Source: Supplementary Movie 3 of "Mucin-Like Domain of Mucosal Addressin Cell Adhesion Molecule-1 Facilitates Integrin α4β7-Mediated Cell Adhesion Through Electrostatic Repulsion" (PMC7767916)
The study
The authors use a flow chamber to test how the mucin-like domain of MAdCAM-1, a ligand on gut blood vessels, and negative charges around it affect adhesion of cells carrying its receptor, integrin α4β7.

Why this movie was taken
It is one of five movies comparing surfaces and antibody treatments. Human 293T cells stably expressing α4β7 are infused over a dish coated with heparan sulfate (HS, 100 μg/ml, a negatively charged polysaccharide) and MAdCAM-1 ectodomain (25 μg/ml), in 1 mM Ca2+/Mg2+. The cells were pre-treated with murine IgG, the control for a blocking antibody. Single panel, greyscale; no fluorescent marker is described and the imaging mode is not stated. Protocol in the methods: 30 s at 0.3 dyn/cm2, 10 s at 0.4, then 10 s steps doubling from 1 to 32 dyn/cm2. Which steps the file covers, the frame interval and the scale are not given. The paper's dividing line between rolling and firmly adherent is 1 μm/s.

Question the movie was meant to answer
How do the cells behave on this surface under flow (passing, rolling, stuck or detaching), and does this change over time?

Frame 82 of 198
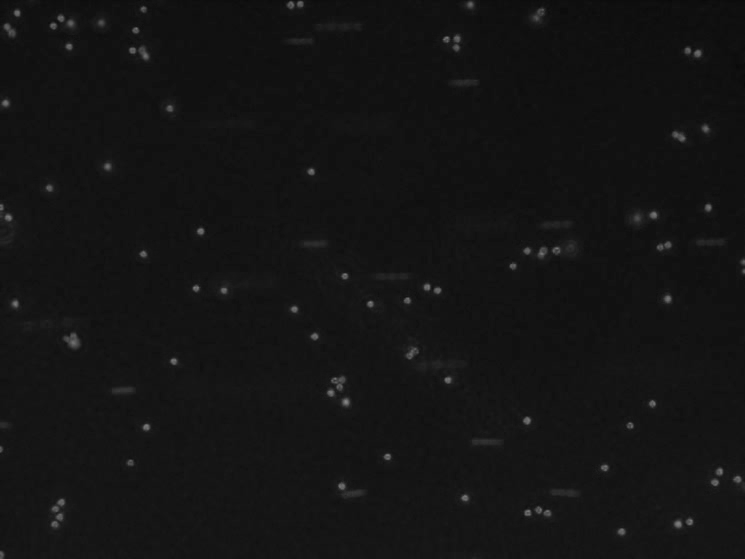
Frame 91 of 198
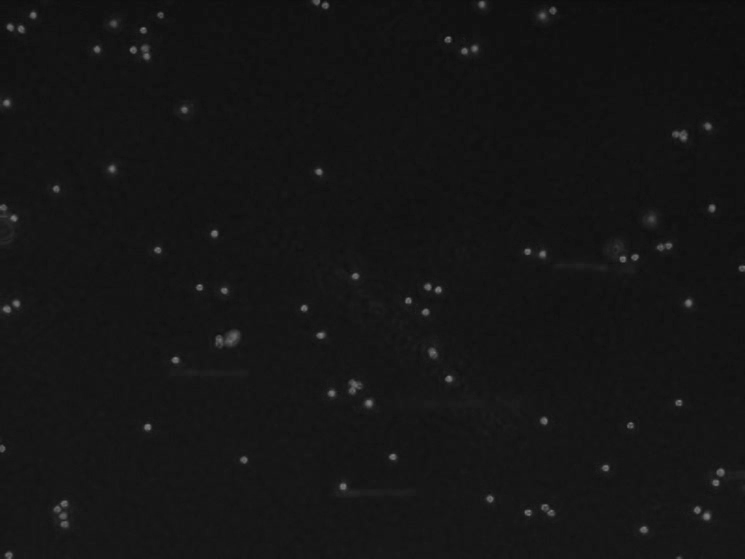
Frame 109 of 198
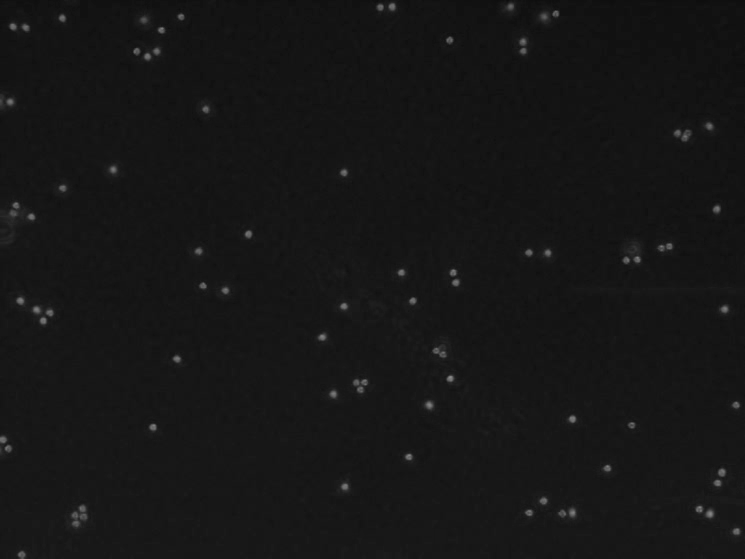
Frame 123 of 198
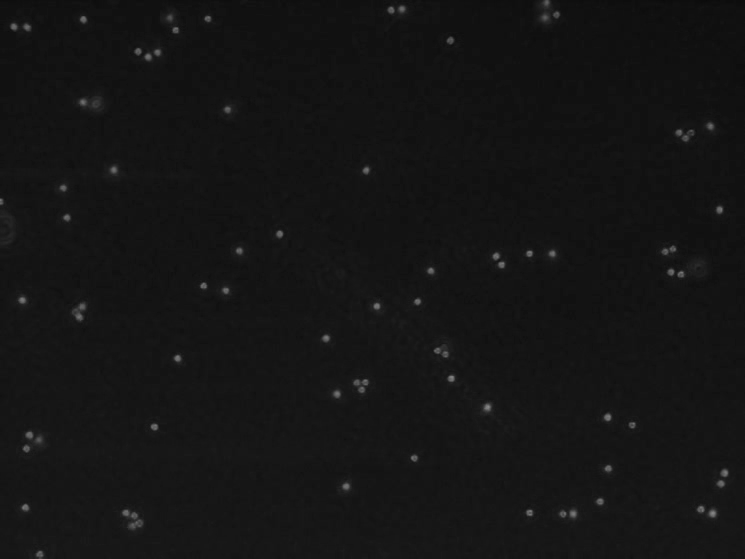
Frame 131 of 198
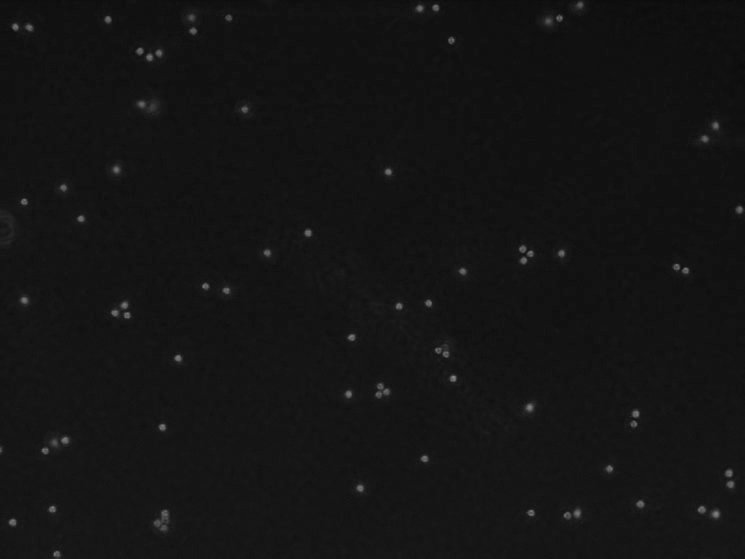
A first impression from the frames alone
Individual cells switch from arrest to rolling at their own shear step. The averages suggest gradual weakening, but single cells look switch-like. The lower central single hardly moves from frame 85 to 123, then rolls from the step inferred as 4 dyn/cm2. The first held cell creeps only about three diameters in over 120 frames, then rolls at roughly half a diameter per frame from frame 143 (inferred 8). The slow last survivor resists until the top step. Each cell may carry its own bond reserve, and the population curve may be the sum of these thresholds. The earlier notes preferred a graded continuum. The frame-82 cell accelerates more gradually, so not every cell is sharp.

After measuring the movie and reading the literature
Stuck cells let go at different flow steps
As flow over cells carrying a gut-homing receptor was doubled every ten seconds, most stuck cells either stayed nearly still or changed to rolling just after an increase in flow, and different cells let go at different increases.

Cells carrying α4β7 were pulled over MAdCAM-1 and heparan sulfate while shear was raised in doublings. The first reader thought that single cells hold, then switch to rolling, each at its own step. I tracked all visible cells.

What cannot be tested comes first. Each cell is loaded once, shear only doubles, and no receptor signal exists. A lasting personal threshold and a 'bond reserve' are therefore inferences.

What is seen is clear. Displacement jumps every 20 frames from frame 83, matching the 10 s protocol. The named cells behave largely as described: the first held cell moves at 0.19 px/frame at the inferred 4 dyn/cm2 and 3.3 at 8; the lower central cell at 0.05 at 2 and 2.1 at 4; the frame-82 cell releases at 8 but gains speed over seconds. Across the population, held cells began rolling in 27 of 105 cell-steps across a rise and in 1 of 115 at constant shear. Matched windows give 32 of 113 and 1 of 112. Few cells have intermediate speeds at 4 dyn/cm2 (2 of 63), and released cells nearly reach the speed of established rollers.

The movie without heparan sulfate repeats the step-locking, 15 of 140 against 2 of 148, with release mostly at higher shear. The three control movies hold no cells on MAdCAM-1 and cannot test it.

The results do not all agree. A switch model predicts left-out speeds better than graded models in the main movie (error 0.96 against 1.07 and 1.27), but in movie 2 a scaled common curve is slightly better (1.00 against 1.05). Speeds at 1 dyn/cm2 are nearly continuous, held cells hop at each step, and 11 of 28 fitted onsets lag by at least 2 s. A steep graded response would also be step-locked. An unscheduled jolt at frame 109 released 0 of 35 held cells, but was weaker than real steps, so a role for the jolt is only partly excluded. Brightness, position and capture time do not repeatably predict release.

The source paper plots population means at 1-4 dyn/cm2 and not single-cell release. Two adhesion states, critical shear and history dependence are already predicted by theory, and stop-and-go rolling on MAdCAM-1 is known at lower shear. What remains new is a counted single-cell example. Ramping shear up, down and up again on receptor-stained cells would separate personal thresholds from history.

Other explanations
1. Graded response, each cell its own steep curve (about 20%). FOR: out-of-sample error in movie 2, in-sample power-law fit, continuum at 1 dyn/cm2. AGAINST: the nearly empty middle of the speed range (2/63 at 4), main-movie prediction. A steep enough graded curve would also release only at steps, so the 27/105 against 1/115 count does not exclude it.

2. Identical cells escaping by chance at a load-dependent steady rate. AGAINST: 1/115 at constant shear. About 4%.

3. The pump jolt, not the new load, triggers release (about 8%). Tested with an unscheduled jolt at frame 109 inside the 2 dyn/cm2 step: 0 of 35 held cells rolled afterwards, against 7/42, 8/33, 7/21 and 6/9 at real steps. But that jolt was weaker (median hop 0.19 px against 0.96-2.04), so this is only partial evidence against.

4. Sticky patches (about 5%). FOR: neighbours share thresholds in the main movie (p=0.03). AGAINST: not in movie 2 (p=0.21); released cells are not seen held again (0/14). Touching cells may explain the link.

5. Tracking or drift artefact (about 3%). AGAINST: stable ring, traces, repeat in movie 2.

6. Contact age: rho -0.12, p=0.58 main; -0.31, p=0.10 movie 2. Not shown.

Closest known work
Nearest opened: PMC7013535, a mechanical model of adhesion under shear predicting firm and rolling states, a bistable range depending on loading history, and an upper threshold for rolling. Same: two states and a critical shear. Left as new: single-cell counts for α4β7 on MAdCAM-1, and release spread over several shear doublings.

PMC10670920 (opened): RPMI 8226 cells on MAdCAM-1 at 0.1-0.6 dyn/cm2; stop-and-go rolling, catch-slip bonds. Same ligand pair and single-cell traces; differs in low shear and in not following arrested cells to a rolling step.

PMC7767916 (source, opened): population means only.

PMC3656870 (abstract only): two populations of α4β1/VCAM-1 bonds; a possible mechanism, different integrin.

PMC6857480 (abstract only): review of detachment under shear.

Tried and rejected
- Hinge fits: 19 of 38 knots lie within 2 frames of a step (25% expected); weak, since many cells change at several steps and any force-sensitive cell would.
- Sliding onset detector: phase-locking is inflated because its look-ahead crosses steps and hops trigger it; p-value not used.
- Brightness and x/y position: no repeatable link to threshold (x in movie 2 p=0.025, not in main p=0.34). Neighbour distance: none. Capture time: p=0.035 in movie 2, but p=0.10 once never-released cells are included.
- Held-out prediction: switch best in main, not in movie 2.
- Unscheduled jolt: no release, but weaker than real steps.
- 32 dyn/cm2: too few long tracks in the main movie.

